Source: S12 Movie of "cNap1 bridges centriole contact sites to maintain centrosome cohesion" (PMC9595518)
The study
The author uses live-cell imaging, expansion microscopy and protein targeting in cultured human cells to study cNap1, a protein found at the proximal end of centrioles, and its possible role in keeping organelles close together. In one set of experiments, cNap1 is artificially targeted to other organelles, including mitochondria (a construct called mito-cNap1), where it has not been reported to localise.

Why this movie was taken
It is the untransfected control for a matching movie of cells expressing mito-cNap1. Living human U2OS cells, without the construct, are stained with MitoTracker (yellow, mitochondria) and Hoechst 33342 (blue, DNA in the nuclei). Single panel, one Airyscan confocal z-slice, so structures can move in and out of the plane. Frames are 2 s apart; the file has about 200 frames (about 400 s if each frame is one time point). No clock is printed. Scale bar 3 µm.

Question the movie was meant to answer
How are mitochondria arranged in untransfected cells, and how, if at all, do they move over several minutes?

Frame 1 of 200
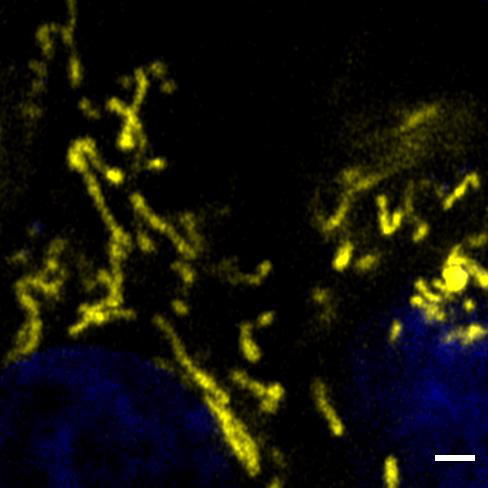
These U2OS cells keep their mitochondria as separate tubules spread through the cytoplasm, the baseline against which mito-cNap1 will be judged. Parts of two nuclei, marked by Hoechst, lie in the plane and probably belong to neighbouring cells. MitoTracker, whose loading generally depends on membrane potential, suggests the mitochondria were energised when stained.

In mammalian cells generally, kinesin-1 and dynein, coupled through Miro and TRAK adaptors, carry mitochondria along microtubules, while Drp1 drives fission and mitofusins with OPA1 drive fusion. cNap1 normally sits at the proximal ends of centrioles, where it helps hold the pair together. The wider experiment asks whether placing it on mitochondria is enough to make them cohere; here they lack the construct, so the movie tests how freely they move without it.

At this moment the network is mixed: long tubules run beside and away from the left nucleus, one folds back into a hook, others branch, and short rods lie between the nuclei. Some pieces may join outside this thin slice. Spacing is uneven even without the construct: mitochondria crowd beside the right nucleus around a large, intensely stained round body, perhaps a swollen mitochondrion or a tight clump. Motion cannot be judged from one frame.

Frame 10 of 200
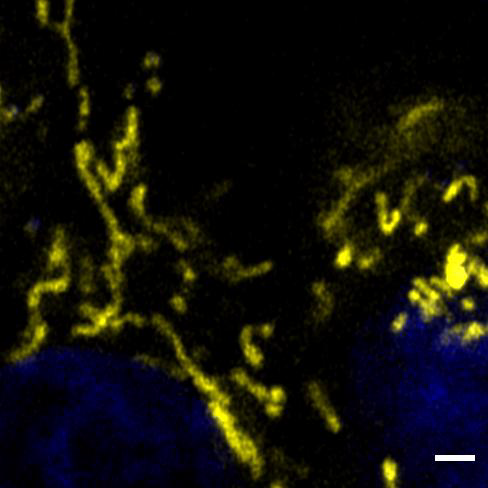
Mitochondria in the left cell are remodelling within about 18 s, and one tubule appears to exchange partners. The arm of the hooked tubule first swings toward its branched neighbour, then a gap opens at the bend. The freed, U-shaped piece next lines up with the neighbour, and the two now look like one continuous V. This fits fission at the bend, probably by Drp1, followed by mitofusin- and OPA1-mediated fusion. Matrix mixing was not tested, though, so the new join could be close contact, and a tubule dipping out of the slice could mimic the gap.

Above the left nucleus, a side branch at the base of the hooked tubule now nearly bridges to the tubule flanking the nucleus on the side facing the right cell, by extension or by coming into plane. The hooked tubule's long shaft hardly moves, so the tips and branches are the mobile parts here, perhaps pulled by motors.

The right cell's mitochondria mostly hold their places, although one rod bends into a hook. Thus, even without the construct, mobility varies locally.

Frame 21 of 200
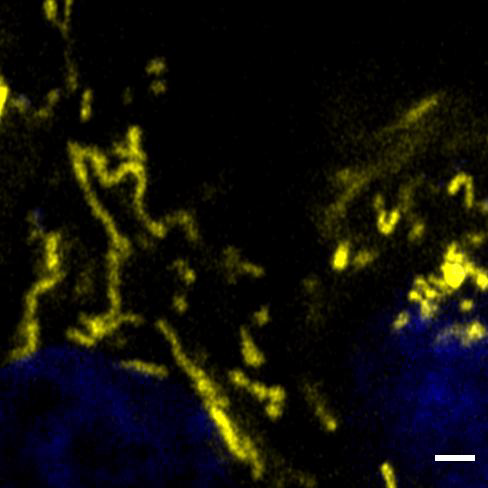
The left cell's mitochondria keep exchanging contacts, over about 22 s, and the ends that meet seem to be brought together by movement of the tubules themselves. One arm of the V first returns to the top of the long tubule it had left, about 14 s after the gap appeared. Its other arm then parts from the upper segment, and a neighbouring rod rises to meet the freed end, making one continuous zigzag. The upper segment still touches or overlaps this junction. The quick return and separation weaken my earlier reading of fission at the bend followed by completed fusion; a bend dipping out of the slice, transient fusion or simple contact now fits as well.

Connections are also lost: the near-bridge to the tubule flanking the nucleus opens, and the hook between the nuclei appears to split into two pieces. Drp1-driven fission could do this, but so could a thin link leaving the slice, and that hook had already shown a passing gap.

The right cell's cluster and curved rods largely hold position, so remodelling remains local, without wholesale gathering of mitochondria.

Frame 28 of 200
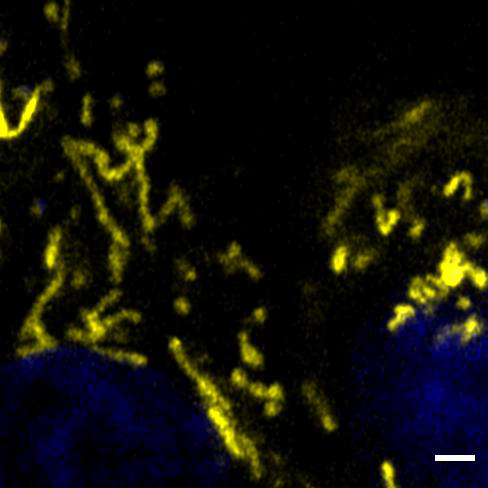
Mitochondria in the left cell now show both fast transport and a likely division within about 14 s. A strongly stained tubule slides into view at the cell's far side, and its leading end then turns away from the nucleus, so the tubule takes the shape of a sharp V. The end covers about 4.6 µm in 6 s, roughly 0.8 µm/s. That speed and directed path fit motor-driven travel along a microtubule; outward travel would suit kinesin if the tracks run outward from near the nucleus, but they are unlabelled and some of the tubule may be rising into the slice.

The long tubule thins near its lower end and then separates from the branched mitochondrion beside the nucleus, which keeps a short stub. Drp1-driven fission fits this, but a dip out of plane is not excluded. Nearby, a rod slides along the nucleus toward the branched piece.

The upper segment reshapes into a fork yet stays attached to the zigzag, making a stable link there more plausible than overlap. In the right cell, the lobe at the end of the stacked rods bridges to an isolated rod, and within about 6 s it reads as part of that rod with a gap behind it. That exchange could be fusion followed by fission, or contact only.

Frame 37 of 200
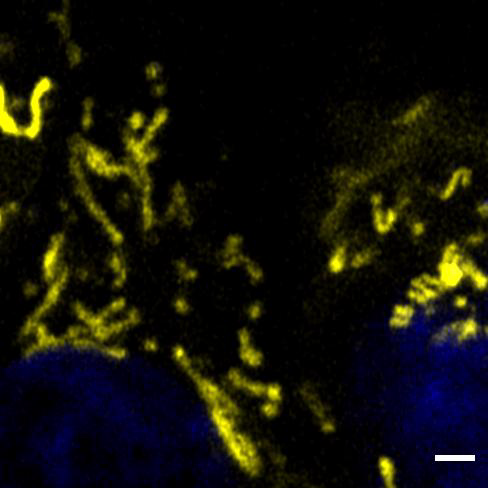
The left cell's brightest tubule is drawn out and then springs back, while the long tubule nearby appears to divide, all within about 18 s. The bright tubule's leading end runs a further 3 µm or so away from the nucleus in about 6 s, the arm behind it becoming thin and faint. It then recoils by about 2 µm within 4 s and thickens again. This fits a motor stretching a membrane that is held at the bend, then letting go; part of the thin end may also have left the slice. Motor-driven extension and retraction of thin mitochondrial tubules along microtubules is known from other mammalian cells (PMC7478960). The V then broadens into a U and its free tip bends over.

The long tubule narrows at its lower elbow and a clear gap opens, leaving a blunt upper end and a short lower fragment. Both stay in focus on either side, which favours Drp1-driven fission over a dip out of the slice.

The fork's arms briefly close into a small ring, then reopen with one tip rounding up, while its base stays joined to the zigzag. The rod on the nuclear surface slides further along and now meets the neighbouring tubule's foot; contact or fusion would look alike. The right cell's cluster stays largely put.

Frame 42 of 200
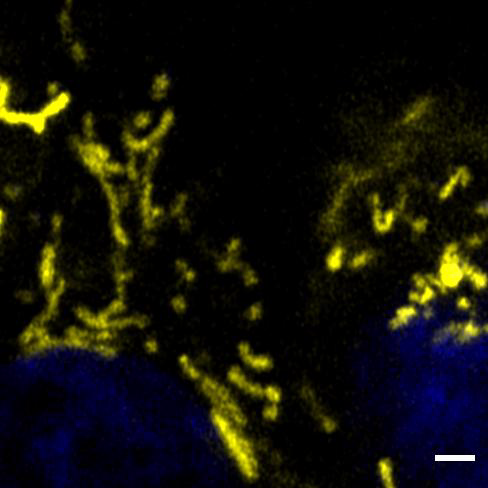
The left cell's strongly stained tubule now bends actively without travelling. Within about 10 s its free arm folds over, points toward its neighbours, curls down and then straightens toward the long tubule, while a short spur persists at the old bend. Pulls from several directions, probably by motors on different microtubules, could do this. The spur may be membrane drawn from the bend or just a tight kink.

The long tubule's upper half swings inward against the zigzag, closing the space between them. At its cut lower end, the short fragment now reaches the branched mitochondrion, and faint signal partly refills the gap. Re-contact after fission is possible, but so is a link that had dipped out of the slice, so the fission case is weaker.

The fork's upper cup separates from its side arm, then they touch again as the stem appears as two strands. That again suggests overlapping tubules rather than one stable branch. The right cell's cluster reshapes slightly but stays in place.

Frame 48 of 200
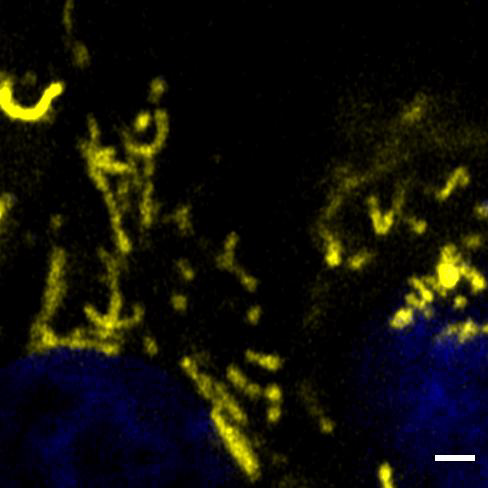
The left cell's brightest tubule relaxes over about 12 s. The spur at its bend is drawn in within 2–4 s and the kink rounds into a smooth U, favouring a briefly pulled or kinked membrane over a lasting branch. Probably a motor or tether let go and membrane tension smoothed the curve.

The lower fragment of the long tubule straightens and joins the branched mitochondrion near the nucleus, whose arms curl up around the junction like an anchor. Its upper tip now lies beside, not in line with, the long tubule's blunt end. That offset revives the case for a real division, followed by a change of partner, though contact alone could explain the new join.

At the far side of this group, a rod settles along the perinuclear tubule's foot until the two look like one column, by fusion or overlap. The compact knot atop the long tubule opens into a zigzag, so this crowding was temporary. The right cell's cluster still holds its place.

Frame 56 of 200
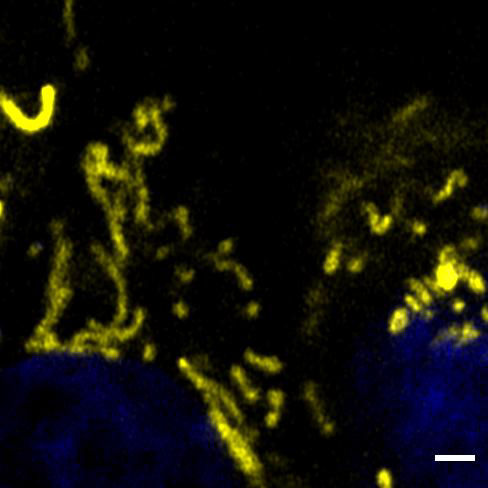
The left cell's tubules are mostly curling and folding over these 16 s, with little net travel. The fork's cup closes again: its bright tip and curved arm meet within about 6 s, and the loop stays nearly shut, leaving a short tail. Because it reopened earlier, reversible contact or crossing strands is at least as likely as self-fusion.

The spike atop the long tubule draws down within 6–8 s, and the zigzag there rounds into a compact loop, probably through loss of a pull and membrane recoil, though the tip may have left the slice. The brightest tubule's free arm swings back and forth while keeping its U, as expected of a tethered tubule under intermittent pulls.

Near the nucleus, the anchor collapses onto the perinuclear tubule's foot and the lower fragment now curves smoothly into one arm. Its upper tip leans away from the long tubule's blunt end, so that junction has not been restored. Between the nuclei, a rod parts from its two-lobed end at the start of the interval and the gap lasts. Both sides stay sharp, so a small division is plausible, though loss of a simple contact would look the same. The right cell's rods stay separately resolved and nearly stationary, so crowding there does not mean merging.

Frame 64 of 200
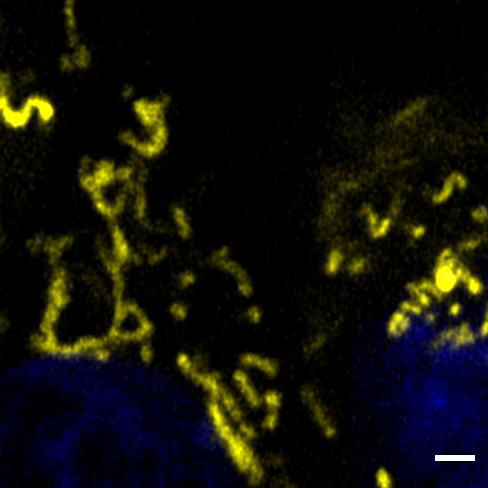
The left cell's tubules rejoin and curl within 16 s. The long tubule's blunt end first meets the lower fragment from the side as a Y, then the fragment's spare tip fades and the two read as one column to the nucleus. This reverses my last conclusion that the junction was not restored: probably fission followed by end-to-side refusion, though the tip may simply have left the slice.

The brightest tubule keeps its U for about 8 s, then its free arm folds over within 2–4 s, leaving an S. Such quick buckling suggests opposing motor pulls or compression along a tubule held elsewhere.

Beside the nucleus, the branched mitochondrion's curled arm closes into a small loop against the rejoined column, while the fork's cup opens into a hook, again favouring reversible contact there. The perinuclear tubule's upper tip spreads into a T and meets a small faint body. The right cell's cluster barely moves.

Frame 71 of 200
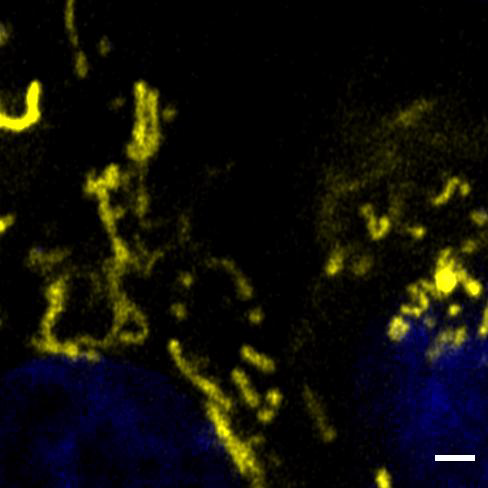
The left cell's mitochondria unfold and straighten over about 14 s, mostly without net travel. The fork's open hook stretches away from the nucleus over 8–10 s, its short tail draws in, and it ends as two closely parallel strands. A tubule folded into a hairpin and pulled at its tips, perhaps by motors along one microtubule track, would give this. The paired strands also fit the earlier idea of overlapping tubules, and a single split tubule is less likely.

The brightest tubule's S proves short-lived: its free arm folds back, curls inward for several seconds, then springs straight within about 2 s, restoring the U. Such reversibility suggests elastic recoil after a motor or tether lets go.

The compact loop atop the long tubule opens on one side, so it was probably held by contact. The T-shaped tip parts from the perinuclear tubule, but it is faint and may be leaving the slice. The rejoined column still reaches the nucleus. The right cell's cluster stays in place, with only small local bending.

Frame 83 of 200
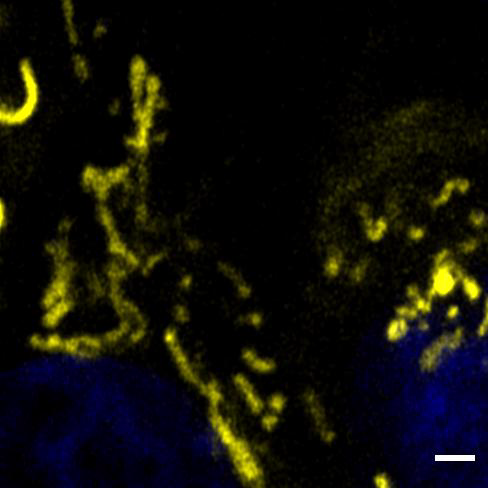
The left cell's mitochondria are extending and changing contacts over about 24 s. The paired strands advance by nearly 2 µm away from the nucleus, their tips splaying apart while their lower parts draw together, so the pair becomes a Y. Motors pulling each free end along its own track while the strands are held lower down would explain this. A bright knot at the base appears and then smooths out, probably slack being drawn in.

Beside the nucleus, the perinuclear tubule separates from its foot late in the interval. Both ends stay in view, which favours Drp1-driven fission or loss of a simple contact over a dip out of the slice. The foot now reads as one curve with the rejoined column, where the small loop has narrowed, so it may be changing partners.

The long tubule's loop unfolds into a two-armed T, supporting contact closure. The brightest tubule's tip folds inward and straightens again within about 8 s, another reversible bend. The right cell now rearranges too: its stacked rods loosen into a zigzag, and a rod lying along the nuclear edge swings round to point across the nucleus within about 10 s. That rod is hazy, so part of the swing may be tilting.

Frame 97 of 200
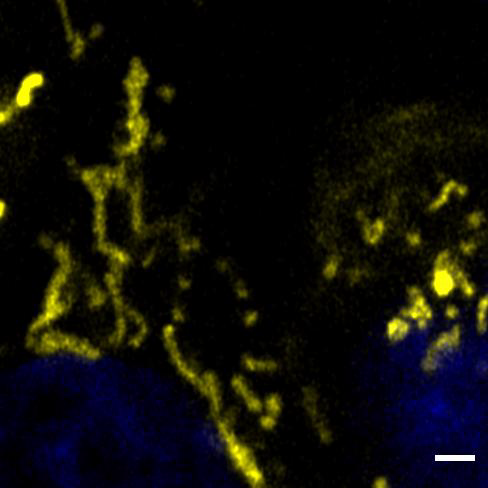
The left cell's mitochondria are swapping neighbours again over about 28 s. Next to the nucleus, the foot loses its link to the rejoined column around midway. By the end the perinuclear tubule bends down to meet the foot's opposite end, and the column is left with two separate prongs. The foot's join to the column that I described last time was therefore temporary, favouring reversible contact or brief fusion over a stable change of partner.

The Y's shorter arm slides back along the longer one within about 14–18 s until the two read as one knobbly strand, probably because its outward pull was lost. Its base leans onto the long tubule's T-shaped tip. A faint strand beside that tubule also strengthens, most likely by rising into the slice, so the new ladder-like arrangement need not be fused.

The brightest tubule's U flips to an S within about 10 s, then its tip straightens and refolds. Its middle dims to a faint neck, by constriction or by dipping out of the slice. In the right cell, the loosened stack parts from the round body early in the interval, so that crowding was partly loose contact.

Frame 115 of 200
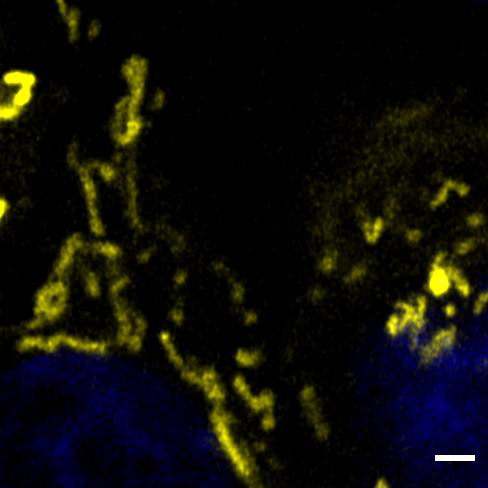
The left cell's long tubule appears to divide again while its lower part gains a new neighbour. The tubule thins at the elbow within about 12 s, and a gap opens by about 24 s and persists to the end of the interval. Both blunt ends stay in focus, so Drp1-driven fission is likely. The split is near the earlier break and rejoining site, so this may be a recurrent weak point, or the join there may never have fully fused.

Meanwhile the perinuclear tubule's upper tip reaches the lower piece's freed head, and the two form an arch that holds for the last 14 s or so; fusion or close contact would look alike. The perinuclear tubule's lower body rounds into a small ring as the foot straightens along the nucleus toward the column's base.

The T's side arm pulls away from the faint parallel strand, supporting the view that the ladder was contact, not fusion. The brightest tubule straightens, then folds back within about 6 s, its neck still narrow. Between the nuclei, a rod again meets the two-lobed piece it had parted from. In the right cell, the ring at the end of the loosened stack joins the rest of the clump and opens into a hook, so the cluster is reshaping in place.

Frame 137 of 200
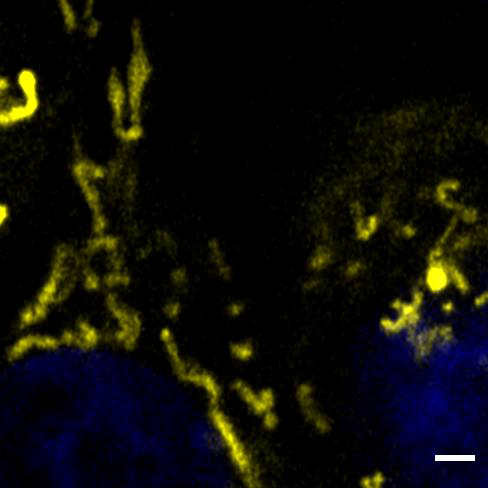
Over about 44 s, the left cell's mitochondria are mainly being pulled out and unfolded. The knobbly strand opens into two arms still joined at a rounded base, strengthening the folded-hairpin reading. In the last 20 s its longer arm extends about 2.5 µm away from the nucleus and tapers to a thin tip while the base stays put, as expected of a motor pulling a tethered tubule's end.

The long tubule's upper piece buckles, touches the lower piece's head, parts, then straightens and touches it again. Such repeated contact looks more like probing than completed refusion. The perinuclear arch has opened, so that join was temporary, and the small ring below it has flattened. The brightest tubule's hook springs upright within about 14 s and returns to a U. Its narrow neck also refills to full strength, so the two sides had probably never divided.

In the right cell, a thin strand newly links the round body to a rod that has curled. Motor-drawn tubulation is possible, but so is a strand rising into the slice.

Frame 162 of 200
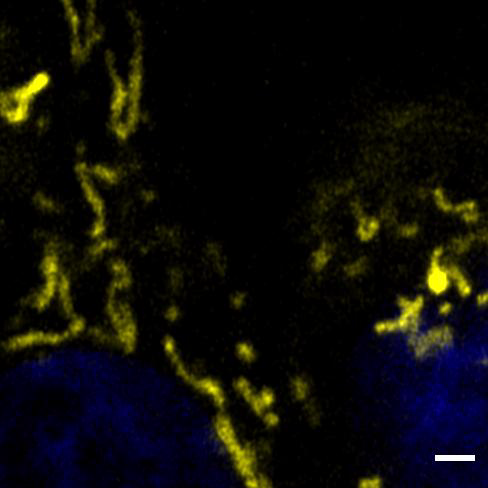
The left cell's mitochondria keep exchanging contacts over about 50 s, and one small piece appears to change partners. The long tubule's upper piece leaves the lower piece's head within about 8 s, then meets it again by about 34–42 s. The head now stays with the upper piece while a gap opens beneath it, consistent with fusion above and Drp1-driven fission below, though contact or a link leaving the slice could look the same.

Beside the nucleus, the perinuclear tubule gains a second leg that reaches the foot. The hairpin's arms lengthen modestly and its base narrows but holds place, as expected of pulled ends on an anchored tubule. Another V advances inward at the cell's far side. The brightest tubule thins until its tip looks detached for a moment, then reads as continuous within about 4 s, so lasting division is unlikely.

In the right cell, the thin link to the round body vanishes within about 8 s, leaving a short stalk, and the rod uncurls; any connection was brief. The hook at the end of the cluster swings out into a straight arm pointing toward the left cell within about 10 s, so mitochondria here can also be pulled out locally.

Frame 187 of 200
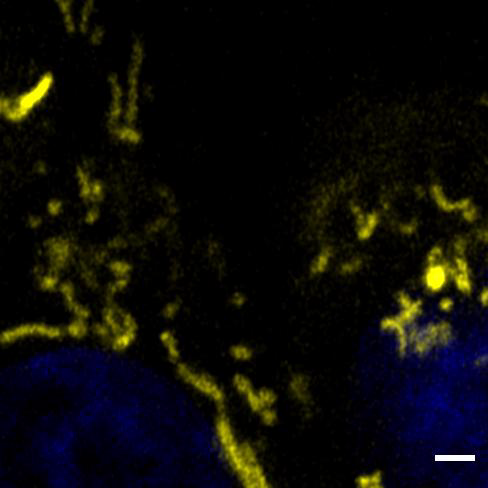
Part of the left cell's network seems to break into short pieces over about 50 s. The long tubule's upper piece draws down from a Y into a compact cup within about 26 s, leaving a separate bead below. Drp1-driven fission and recoil could do this, but the remnants are faint, so tilting out of the slice is equally plausible. MitoTracker signal has also fallen by about a third in both cells since the start, probably by bleaching, so thin links are now easier to lose. The long tubule's lower end has already parted from the small head by about 16 s, so the fusion I suggested there was probably only contact.

The perinuclear tubule first stretches upward, then in the last 16 s dissolves into haze and dots; the haze favours its leaving the plane, at least in part. The foot on the nuclear surface stays sharp, so the whole cell has not lost focus. The tubule flanking the nucleus gaps near its tip for about 12 s, then reads as continuous again.

The hairpin's base bends sideways while its arms dim, and the brightest tubule straightens into a smooth curve. The right cell's cluster spreads into several arms, one over the nucleus, but does not fragment, which argues against general, light-induced fragmentation.

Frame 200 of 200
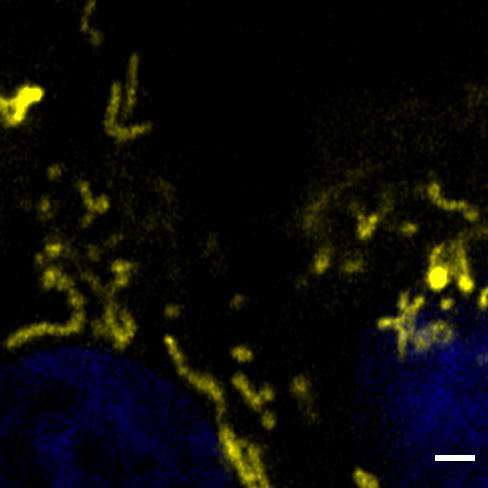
The left cell's mitochondria keep reshaping over these 26 s, and part of its apparent fragmentation reverses. The haze above the nucleus resolves within about 18 s into a beaded tubule running smoothly into the foot, so the perinuclear tubule had mostly tilted out of the slice rather than broken up. The bead below the small cup also reads as its stem again, weakening the case for fission there.

The hairpin's base pushes out a foot within about 4 s, probably pulled by a motor. Its shorter arm stays continuous with that foot, while the longer arm draws back and loses its clear link. Two neighbouring tubules, or a late division, now fit as well as one folded strand. The brightest tubule's tip retracts by about 1.5 µm, thickening into a knob and then a bend, as if folding. Between the nuclei, a bead parts from the two-lobed piece, a possible small fission.

The right cell's cluster mostly holds its place. The control thus ends with mitochondria still dispersed, making and losing contacts without gathering into one mass.

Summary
In mammalian cells generally, motors carry and stretch mitochondria along microtubules, tethers hold them, and Drp1, mitofusins and OPA1 divide and join them. No motor, track or fission protein was labelled here, so those assignments are inferred.

At the start, these U2OS mitochondria are dispersed tubules, with a denser group beside the right nucleus. The left cell's tubules exchange contacts from the first 20 s. At about 46–60 s a strongly stained one slides into view and runs away from the nucleus at roughly 0.5–0.8 µm/s, then recoils by about 2 µm and mostly flexes in place. The long tubule gaps at an elbow by about 72 s, reads as one column to the nucleus by about 126 s and gaps again by about 228 s. A folded or paired strand stretches outward, most clearly at about 250–270 s. By about 370 s parts of the left network look fragmented, but the perinuclear tubule reappears by 398 s, so tilting out of the slice explains some of it; a loss of about a third of the MitoTracker signal in both cells, probably by bleaching, adds to that look. The right cell's cluster moves more slowly but is not static: its stacked rods loosen into a branched, multi-armed group that stays together. Most joins I followed proved temporary.

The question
Mitochondria in these untransfected cells are mostly separate or branched tubules, rods and small bodies spread through the cytoplasm, locally crowded near the right nucleus. They do move. Tubules bend, extend, retract and change contacts within seconds, with occasional runs of micrometres, while the right cell's group rearranges more slowly. They do not gather into one mass over about 400 s (compare frames 1, 64, 115 and 200).

The movie answers arrangement and movement clearly for this region, but fission, fusion and long-range transport only partly, because one slice covers parts of probably two cells. It cannot by itself show what mito-cNap1 does. In the matching movie (S11), the cell with mito-cNap1 signal holds its mitochondria in one compact mass beside the nucleus that barely changes, while a neighbour without visible construct keeps separate, moving tubules like those here.

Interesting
1. The long tubule gaps, rejoins and gaps again near one elbow (frames 37, 64, 115). The site could be a recurrent fission point, perhaps marked by an ER contact, or a join that never fused. Paired fission and fusion within tens of seconds is known in HeLa cells (PMC3359327). Confidence is low to moderate. Imaging Drp1 and ER in fast z-stacks, with photoactivated matrix GFP to test content mixing, would separate these.

2. Mobility differs by region: apart from the loosening stack, the right cell's mitochondria keep their relative places and shift together by about 1.3–1.7 µm toward the left cell, while the facing edge of their nucleus does not follow. The cytoplasm may be sliding past the nucleus, with the mitochondria tethered to a shared scaffold; simple translation of the whole cell fits poorly. I am fairly sure of the difference but not its cause. Tracking them with labelled microtubules and actin, with and without nocodazole, would test it.

3. The brightest tubule and the right cell's round body stain far more strongly than their neighbours. Higher membrane potential, greater thickness or swelling could cause this. The contrast is clear, its meaning uncertain. TMRM with a matrix protein marker, FCCP controls and correlative electron microscopy would help.

